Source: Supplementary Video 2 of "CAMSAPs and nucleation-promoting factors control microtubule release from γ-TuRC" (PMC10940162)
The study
The authors rebuild microtubule nucleation in vitro from purified components, without cells. γ-tubulin-containing complexes (γ-TuCs, a mix of complete and incomplete γ-tubulin ring complexes) are purified from human HEK293T knock-in cells through GFP- and Strep-tagged GCP3, fixed to a coverslip with an anti-GFP nanobody and supplied with free tubulin. Other proteins are added to test their effects.

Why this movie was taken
It belongs to the assays with chTOG, a microtubule polymerase. The mix holds 17.5 µM porcine tubulin (about 3% labelled), 50 mM KCl and 50 nM chTOG–mCherry, not pre-incubated with the γ-TuCs. One merged panel, TIRF microscopy at 30 °C: GCP3–GFP (γ-TuC) yellow, HiLyte647-tubulin cyan, chTOG–mCherry magenta. A frame every 3 s for 10 min, 201 frames; printed clock in min. Scale bar 2 µm. The white arrow and any text are added by the authors; in the first frame the arrow points to a yellow spot.

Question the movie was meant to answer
With chTOG present, what happens over time at a surface-bound γ-TuC, and how do any microtubule there and its ends behave relative to it?

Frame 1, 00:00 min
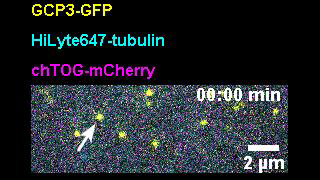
The γ-tubulin complexes are sitting on the glass as isolated, apparently empty templates. Each GCP3–GFP spot is probably one γ-TuC or a small cluster held by the nanobody. About eight or nine are scattered here, some fainter than others, but a diffraction-limited spot cannot tell a complete ring from a partial one.

From other work, a full ring presents about 14 γ-tubulins on GCP spokes, and αβ-tubulin dimers stack on it to start a microtubule. The ring then caps the minus end while the plus end grows outward. Purified rings are open and match the 13-protofilament lattice poorly, so the first layers of tubulin form slowly and most complexes stay idle. chTOG binds curved tubulin dimers through its TOG domains. It speeds plus-end growth and, in other assays, helps nascent microtubules past this barrier. Here it was not pre-bound to the complexes, so it must find them or the growing lattice from solution.

The experiment asks whether the γ-TuC nucleates, and whether it then stays on the minus end as a stable cap and anchor or lets that end go.

At time zero no filament extends from any complex, including the arrowed one, and neither tubulin nor chTOG is clearly enriched there. Both give only a diffuse, noisy background, consistent with soluble protein.

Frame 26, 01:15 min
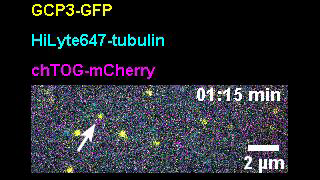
The γ-TuCs are still idle. After 75 s in 17.5 µM tubulin with chTOG, no complex in view carries a microtubule, and the arrowed one stays where it was, with no lasting tubulin or chTOG signal above the noise. A few magenta-rich specks near it are no stronger than the background, so they cannot be read as chTOG binding. Free tubulin is plentiful, so the delay probably lies in assembling the first tubulin layers on a poorly matched template. Short-lived or very small tubulin assemblies could also form unseen, since only about 3% of the tubulin is labelled.

The nanobody holds most complexes in place, but the population is not entirely fixed. One GCP3–GFP spot appears at the lower edge within 12 s and stays, probably a complex landing from solution, while another beside the arrowed complex is seen only briefly. The arrowed spot dims near 01:03 and returns, so its dimming is fluorescence flicker, not detachment.

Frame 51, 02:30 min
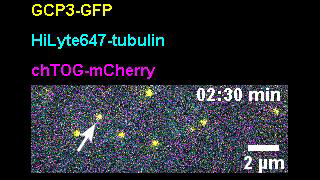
The γ-TuCs have still not nucleated: after 2.5 min no complex carries a microtubule, and the arrowed one remains bound in place. Its GCP3–GFP signal fades and recovers again, and it looks slightly paler now. Unmarked complexes show similar paleness at times, so this is not evidence that tubulin or chTOG has accumulated there. Soluble chTOG at 50 nM has therefore not quickly switched these templates on. Probably each complex makes repeated attempts at the first tubulin layers that collapse before a lattice is stable, but such small intermediates would be invisible here.

One faint complex, about 3 µm from the arrowed one, does carry a weak but persistent chTOG signal when the first two minutes are averaged, and it stays empty too. Having chTOG at a complex is therefore not enough to start a microtubule, although this faint spot could be a partial ring or a small aggregate.

Surface attachment is less permanent for some complexes. The one that landed at the lower edge is still bright at 01:54 but gone by 02:06 and does not return. Another GCP3–GFP particle appears beside a fixed complex around 01:54 and is gone by 02:06, most likely a brief encounter with the surface. Each goes in a single step, which suits unbinding better than gradual bleaching. Neither had a visible microtubule, so these losses say nothing about minus-end release.

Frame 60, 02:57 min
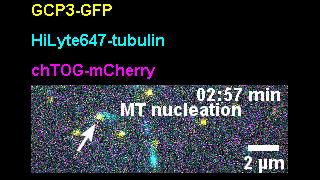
The arrowed γ-TuC has now nucleated. At 02:57 a tubulin filament about 1 µm long extends from it, although none was visible at 02:54. The GCP3–GFP spot stays in place at one end, as expected if the γ-TuC holds the minus end and the free end is the plus end. A micrometre in 3 s is probably too fast for polymerization, even with chTOG. The microtubule more likely grew out of the evanescent field first and then swung toward the glass, so nucleation itself came earlier. A preformed filament landing there is less likely. The label may hide its far tip, and chTOG is not clear on it.

A second microtubule has a different origin. Its tubulin signal appears at 02:39 below a neighbouring γ-TuC, separated from it, and then extends toward and past it by 02:57, at roughly 9 µm/min. That complex is therefore probably a bystander. A rate this high fits a chTOG-assisted plus end, but no chTOG rises above the noise on this advancing tip, so the polymerase is inferred from the speed, not seen.

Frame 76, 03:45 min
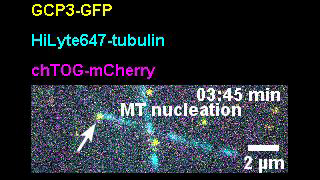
The arrowed γ-TuC is holding one end of a rapidly elongating microtubule. Its GCP3–GFP stays fixed at the near end with no gap to the tubulin, as expected of a capped minus end, while all visible lengthening is at the free, presumably plus, end. The filament reaches the neighbouring microtubule by about 03:06. Its probable continuation appears faintly beyond it by 03:21 and advances to about 9 µm from the complex by 03:45. The gap is best explained by the lattice lifting out of the evanescent field at the crossing; a separate microtubule is less likely.

The tip averages about 10 µm/min. In the authors' companion assay with CDK5RAP2 instead of chTOG, at the same tubulin and salt, a γ-TuC-anchored microtubule grows at only about 3 µm/min, so chTOG is probably driving this one. A faint chTOG signal, too weak to see reliably in any single frame, moves outward with the growing tip at about 9 µm/min. It sits at the end more than along the lattice, which places the polymerase where tubulin is being added. At this speed, the unseen growth before 02:57 may have lasted only seconds.

The neighbouring microtubule also extends past a second γ-TuC while its lower end stays put, supporting the bystander reading. An unmarked complex disappears by 03:21, without a visible microtubule.

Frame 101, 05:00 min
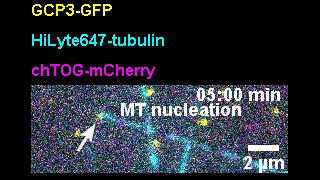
The arrowed γ-TuC is still acting as a stable minus-end anchor about two minutes after its microtubule became visible. GCP3–GFP stays at the same site and no gap opens between it and the tubulin, so there is no sign of release or minus-end shortening. Marks along the lattice also stay still, so the filament is not sliding through its anchor. The far end, presumably plus, gains roughly 2 µm more by 03:57, close to its earlier rate, then runs behind the scale label toward the field edge and can no longer be followed. The distal segments hold the same line on either side of the crossing gap, supporting one long microtubule lifted there.

A third microtubule comes in from below at 04:36, reaches the arrowed one by 04:42 and shows faintly beyond it by 04:48. It therefore crosses rather than branches. Its first 2 µm or so appear within about 6 s, faster than the 10 µm/min seen for growth here, so part of it probably swung down toward the glass. Its other end is out of view, so its origin is unknown.

Other isolated complexes remain empty, so nucleation is still rare. With the far end hidden, chTOG there cannot be judged.

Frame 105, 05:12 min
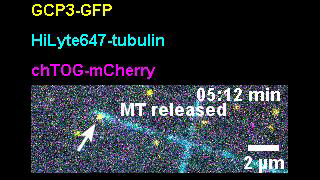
The arrowed γ-TuC has let go of its microtubule, a little over two minutes after the filament became visible. At 05:00 the near end still sits at the GCP3–GFP spot. It shows only a hint of extension by 05:09, and at 05:12 the tubulin reaches roughly 0.4–0.5 µm past the spot while the GCP3–GFP stays put on the glass; the authors label this a release. Brighter stretches farther along the filament have not moved backward with the end. The microtubule has therefore not simply slid through its anchor. Tubulin adding at an exposed minus end is the better explanation, though a short end settling onto the glass could exaggerate the last step. No GCP3–GFP is visible on the displaced end, so that minus end appears uncapped, and it shows no shortening yet.

The neighbouring microtubule is intact at 05:03, has lost its upper 3 µm or so by 05:06 and is gone by 05:09, about 5 µm at 50 µm/min or more, consistent with catastrophe from the plus end. The arrowed filament's gap brightens briefly but does not fill steadily yet. Losing this contact just as the minus end begins to extend might have helped free the microtubule, but that is a guess.

The third microtubule still crosses beyond the junction. chTOG is not distinct at the release site, so its role there is unresolved.

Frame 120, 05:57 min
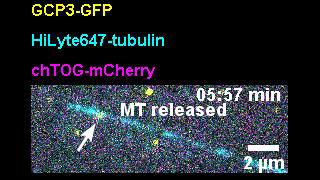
The released microtubule keeps extending past the complex that nucleated it, mainly by growing at its exposed, presumably minus, end. That end moves from roughly 0.45 µm to about 2.1 µm beyond the γ-TuC, slowly until about 05:24 and then at around 3 µm/min, while GCP3–GFP stays put beneath the lattice. Brighter stretches farther along the filament stay still until about 05:36, by which time the end has already gained more than half a micrometre. They then shift backward together by about 0.35 µm by 06:00. The whole filament therefore does slide a little, as a filament no longer held at its end can, but most of the gain is new tubulin. Even with sliding removed, the end grows at about 2 µm/min. In an assay without chTOG, minus ends growing from seeds managed about 0.4 µm/min and plus ends about 1.6 [PMC7280788], so this is fast, and a chTOG contribution is possible but unproven: no distinct chTOG or GCP3–GFP marks the end. It does not depolymerise.

The crossing microtubule persists until 05:51, fades by 05:54 and is gone by 05:57, through rapid depolymerisation or lifting from the surface. The γ-TuC near it also disappears by 05:57 in a single step, probably by unbinding. The arrowed complex has not visibly started a second microtubule, although the overlying lattice could hide a short one.

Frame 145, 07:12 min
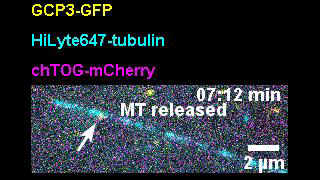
The released microtubule still does not depolymerise from its uncapped, presumably minus, end. That end extends from about 2.1 to 3.2 µm beyond the γ-TuC, averaging about 0.9 µm/min, less than half the earlier rate. The advance is slow and uneven until about 06:48, then faster. Brighter stretches farther along the filament now drift back by about 0.2 µm toward the far end, undoing part of the earlier slide, and then hold still. The filament is thus moving, if at all, against the direction of extension, so tubulin addition at the bare minus end must account for the gain. The dim tip could still be settling into the evanescent field, which would make its short-term rate uncertain.

The arrowed γ-TuC stays at its original site, brightening again before paling, so its earlier paleness was not loss. It does not travel with the exposed end, and no lasting GCP3–GFP or chTOG moves with that end. No separate second microtubule is visible from the complex, although the overlying lattice could hide one; the other complexes remain empty.

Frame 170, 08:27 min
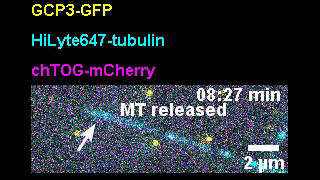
The released microtubule has switched from slow extension to sudden loss at its uncapped, presumably minus, end, and by 08:27 it is already growing again. That end first gains about 0.5 µm by 07:54 and then pauses near 3.7 µm beyond the nucleation site. Between 08:15 and 08:18 about 3 µm of lattice disappears, leaving only about 0.5 µm beyond the site. The end then returns to about 1 µm by 08:27. Brighter stretches farther along the lattice stay in place, so this is not the filament sliding back. The loss takes one 3 s frame, 60 µm/min or more. Plus ends in this assay can shrink that fast, as the neighbouring microtubule did, so a minus-end catastrophe is likely: without a γ-TuC cap, losing the stabilising GTP-tubulin lets protofilaments peel. Breakage near the old anchor site, with the piece drifting off, would look the same.

The arrowed GCP3–GFP is present at 07:48, gone at 07:51 and stays gone. A full ring holds about five GCP3 copies [PMC7280788], so a drop in one step suits the whole complex unbinding better than bleaching, though not every copy need be tagged. Its earlier dimming lasted only single frames. A further γ-TuC appears beside the microtubule at 07:33 and stays, without a visible filament. A faint immobile GCP3–GFP and chTOG spot that the end grows over was there from the start, so it is not a marker on that end.

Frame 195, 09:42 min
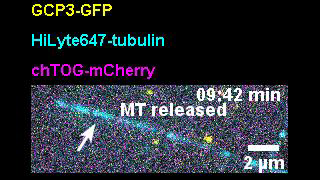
The released microtubule continues to regrow from its uncapped, presumably minus, end. That end moves from about 1 µm to just over 3 µm beyond the nucleation site by 09:24, at roughly 2 µm/min, then stalls near 3 µm until 09:42. Brighter stretches farther along the filament stay put, so the whole filament is not sliding. The regrown stretch carries a different pattern of bright and dim labelling from the one that stood there before the loss, while the older lattice beyond the site keeps its pattern. This is therefore newly built lattice, and the earlier segment was truly lost rather than lifted off the glass and lowered again. The rate resembles the fast phase just after release and is high for a minus end, but no chTOG clearly marks it, so a direct chTOG role there is unresolved.

A short separate piece of tubulin polymer lies beside the growing end at 08:30–08:33 and is gone by 08:36. It could be a passing fragment or aggregate; its origin is not visible.

GCP3–GFP has not reappeared at the nucleation site, as expected if the complex unbound. None recaps the growing end, consistent with a free, dynamic minus end. The complexes still visible carry no filament.

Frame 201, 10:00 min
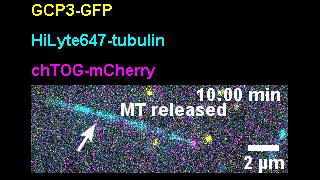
The released microtubule has gone into catastrophe at its far end, so both ends are now dynamic. Between 09:51 and 10:00 that end retreats toward the nucleation site, emerging from behind the label and losing tubulin at roughly 25–35 µm/min, while brighter stretches closer in stay put. The filament is therefore depolymerising rather than sliding.

A distinct chTOG spot sits on the retreating tip. It is already there beside the label at 09:51 and stays with the tip in each frame to the end. This is the clearest chTOG end signal so far, much stronger than the faint one on the same end while it grew, and it supports this being the plus end. In other assays the XMAP215 family also follows shrinking plus ends. Here chTOG may hold on to curved tubulin there, but it clearly does not prevent the loss.

The opposite, uncapped end remains and gains perhaps another 0.3–0.4 µm, though it is dim. GCP3–GFP remains absent from the nucleation site, and a bound γ-TuC beside the retreating tip does not halt it. In this example, with chTOG present, the γ-TuC nucleated, anchored for about two minutes, then released a minus end that grew, shrank and regrew.

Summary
The γ-TuC is a template on which tubulin dimers assemble; it then caps the minus end while the plus end grows. The complexes stayed visibly empty for almost three minutes, consistent with a slow nucleation barrier that soluble chTOG did not quickly remove. A microtubule became visible at the arrowed γ-TuC at 02:57. Its far, presumably plus, end grew at about 10 µm/min with a faint chTOG signal moving with the tip, while GCP3–GFP held the near end. At 05:12 that end lay about 0.45 µm beyond the complex, which stayed on the glass: the microtubule had been released without a visible cap. The exposed minus end extended to about 3.2 µm by 07:12, mainly by tubulin addition, with a backward slide of only about 0.35 µm between 05:36 and 06:00. The arrowed GCP3–GFP vanished in one step at 07:51. About 3 µm of the minus-end lattice was lost between 08:15 and 08:18, and it regrew to just over 3 µm by 09:24. From 09:51 the far end depolymerised rapidly toward the nucleation site, carrying a chTOG spot. No other complex visibly nucleated.

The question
The γ-TuC nucleates a microtubule, anchors its minus end for a little over two minutes, then lets it go while remaining on the glass for more than two further minutes. The freed minus end is dynamic rather than permanently capped. The movie answers this clearly for one microtubule: 00:00 shows the empty complex, 02:57 the attached filament, 05:12 the release, and 07:12 the extended end with GCP3–GFP left behind. In other purified systems without chTOG, γ-TuRC stayed on the minus end and regrowth there was not seen [PMC7338055], so this release is notable. Its cause is answered only partly. This movie has no chTOG-free comparison, and no distinct chTOG appears at the γ-TuC at nucleation or release, so one event cannot show that chTOG promotes either step. Its effect on plus-end speed is better supported: a γ-TuC-anchored microtubule in the companion CDK5RAP2 assay, with the same tubulin, grew at only about 3 µm/min. End polarity is inferred from the GCP3–GFP anchor.

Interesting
The uncapped minus end grew at roughly 0.6–3 µm/min, lost 3 µm within 3 s and regrew. Lattice marks stayed nearly still, and the regrown stretch had a new labelling pattern, so I am confident that lattice was lost and rebuilt. Whether the loss was a catastrophe or a break is open. In seeds without chTOG the minus end grew at about 0.4 µm/min [PMC7280788], so chTOG might assist it here, or the tubulin concentration might. Titrating chTOG, including none, and imaging faster than one frame per 3 s would separate these.

chTOG was clearest on the shrinking far end (09:51–10:00), far brighter than on the same end while it grew. It may hold curved protofilaments there, or be swept along by the retreating end. I am confident of the co-movement in this one event, not of the mechanism. TOG-domain and lattice-binding mutants, imaged in a separate chTOG channel, would test it.

The neighbouring microtubule depolymerised between 05:03 and 05:09, just as the arrowed minus end began to extend. Losing that crossing might have changed force or thermal bending at the γ-TuC joint. This is a guess from one coincidence. Comparing release times for isolated and crossing microtubules, or pulling with an optical trap or flow, would test whether force weakens the cap.

